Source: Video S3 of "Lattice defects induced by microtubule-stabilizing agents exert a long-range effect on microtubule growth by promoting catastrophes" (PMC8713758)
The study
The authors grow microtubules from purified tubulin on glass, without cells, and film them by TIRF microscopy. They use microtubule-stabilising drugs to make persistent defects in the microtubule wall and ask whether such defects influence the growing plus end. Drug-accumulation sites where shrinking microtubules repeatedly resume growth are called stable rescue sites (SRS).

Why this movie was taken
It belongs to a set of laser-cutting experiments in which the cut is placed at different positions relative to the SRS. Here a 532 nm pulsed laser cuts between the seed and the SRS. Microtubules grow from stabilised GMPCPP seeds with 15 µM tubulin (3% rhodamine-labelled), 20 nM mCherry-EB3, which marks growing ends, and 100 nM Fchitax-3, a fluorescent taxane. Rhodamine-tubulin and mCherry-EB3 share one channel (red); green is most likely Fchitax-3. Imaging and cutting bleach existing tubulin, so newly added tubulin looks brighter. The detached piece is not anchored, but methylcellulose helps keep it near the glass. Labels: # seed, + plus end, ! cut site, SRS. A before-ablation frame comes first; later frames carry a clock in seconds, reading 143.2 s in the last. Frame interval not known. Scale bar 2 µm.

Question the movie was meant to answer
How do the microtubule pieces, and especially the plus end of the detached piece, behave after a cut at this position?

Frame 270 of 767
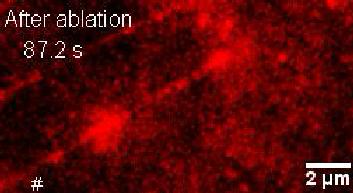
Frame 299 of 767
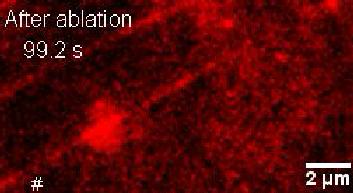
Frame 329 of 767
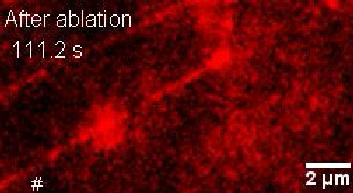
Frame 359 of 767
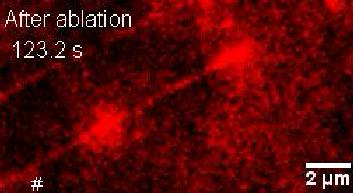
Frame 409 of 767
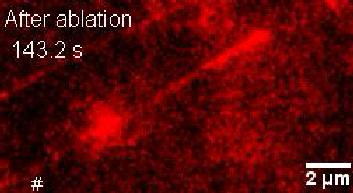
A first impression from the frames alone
Rescue in two attempts: arrest is repeatable but the first regrowth fails. Seen: after losing about 3.7 µm the end stops by about 73 s. A bright tip builds at 81-87 s, dims by 97 s and is gone at 99.2 s, leaving a thin end near the first arrest point. A second bright tip appears from about 105 s and elongates steadily to 143 s. Established: stopping disassembly and rebuilding a GTP/EB3 cap are separable steps. Inference: the SRS may act as a reliable brake from which cap rebuilding is chancy, so arrest and regrowth could have different probabilities. A slower change in the site between attempts, such as tubulin incorporation or drug rebinding, could also make the second attempt succeed.

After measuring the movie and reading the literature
Two ordinary rescues at one drug-marked site
A cut-off microtubule piece stops shrinking at a drug-marked spot, regrows about 0.8 µm, collapses back to the same spot and regrows again, which the paper's own Fig. 5B already marks as two catastrophes and two rescues.

Limits first. This is one detached piece with two arrests. The tests that would separate 'reliable stop' from 'chancy regrowth' (many events, EB3 and tubulin in separate channels, drug followed over time) cannot be run here.

What is seen holds up. The plus end grows slowly until about 66 s, loses some 3.9 µm in about 4 s and stops. From about 77 s it regrows about 0.8 µm at 4.2 ± 0.4 µm/min, stalls at 88-95 s, and shortens back to within about 0.15 µm of the first stop by 99 s. From 105-106 s it regrows at 4.0 ± 0.1 µm/min to the end.

Artefacts were tested. The replayed half of the file starts after the event. Signal beyond the stop falls from 84 to 26, a larger drop than any of 748 overlapping control windows. Neighbour, background and speckle position do not follow it. An in-plane bend is not seen. One result goes the other way: the last 1 µm behind the stop also dims, perhaps from lost EB3 light or slight erosion. An out-of-plane tilt of the tip alone is not excluded.

The stop is at the drug patch. Fig. 5B at 0 s shows green on the detached piece at about x=225 and the stop is near x=223. Fixed spots agree, though the seed-side green end does not follow their shift.

So the first regrowth was not a failed start. It elongated at the later speed, then ended in a second catastrophe. Arrest succeeded 2 of 2 times and regrowth 2 of 2, which gives no basis for different probabilities. Waits of about 7 and 6 s do show that stopping and regrowing are separated in time, but their cause is untested.

In Video S2 a site brightens and empties three times, with longer gaps of 25-29 s. In the single drug-free piece the signal goes between 164 and 168 s and does not return.

The source paper already plots this piece, with two asterisks and two 'Rescue at SRS' arrows, and describes it as typical SRS dynamics. Lag words are absent from its text and supplement. The nearest outside paper, PMC3260198, reports a median 6 s wait at GMPCPP islands. What remains new is two lag values, too few to carry a claim.

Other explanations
1. Arrest reliable but cap rebuilding chancy, first attempt failed. About 0.05. Against: the first regrowth elongated about 0.8 µm at the later speed before shortening. Arrest 2 of 2 and regrowth 2 of 2 cannot show different probabilities. The test needed (many arrests, EB3 and tubulin in separate channels) cannot be run on these files.
2. Tip left the illuminated layer or bent at 97-104 s. About 0.02. In-plane bend tested: 0.3-0.8 µm ahead of the arrest, over ±80 degrees, brightness is 91-134 at 99-104.5 s with no off-axis peak, against 149-226 at 88-95 s. An out-of-plane tilt of only the last 0.7 µm is not excluded by the movie.
3. Splice, replay or display artefact. Below 0.01; replay starts after the event.
4. The site changed between visits (tubulin or drug rebinding). Untestable with one pair and no drug channel in the movie.
5. The swing at 76 s set off the first regrowth. It preceded regrowth by about 1 s, and none precedes the second; 1 of 2, so coincidence is favoured but not shown.

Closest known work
PMC8713758 (source; passages and figures opened): same piece and both rescues marked; no lag measured in what I searched.
PMC3260198 (Tropini 2012; passages read): nearest outside result. Microtubules regrow from GMPCPP-containing islands after a median 6 s (N=60), against 27 s from GMPCPP seeds; some islands (15 events, 17%) fail to stop shrinkage. Same: time to regrowth measured at a stable lattice patch. Differs: nucleotide island, no taxane, no cut. Lags of about 6-7 s here resemble it, but Video S2 gaps (25-29 s) do not.
PMC7423891 (Bollinger 2020; passages read): interruptions of about 7.8 s at 40% GMPCPP, proposed to allow regrowth. Differs: no taxane, no rescue pair.
Rai 2020 Nat Mater, origin of the SRS term, is cited by the source but was not found by search and not opened.
Left as new: only two unreplicated lag values at a taxane site.

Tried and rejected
Single fixed-line kymograph: fails when the piece swings at 76 s. Threshold tracking drops out at speckle gaps (57.6, 100.8-102.4, 121.6-123.2 s); its slopes were noisy, so step-edge fits were used. Two-step fits for the start of the bright segment were unstable, so whether the two restart points differ is untested. Raw pre-cut coordinates put the arrest about 1.9 µm beyond the green peak; the 0 s panel of Fig. 5B and the fixed spots remove this, although the seed-side end does not fit the same shift. My first version said older lattice was unchanged right up to the arrest; a check shows dimming over the last 1 µm behind it, so that is withdrawn.

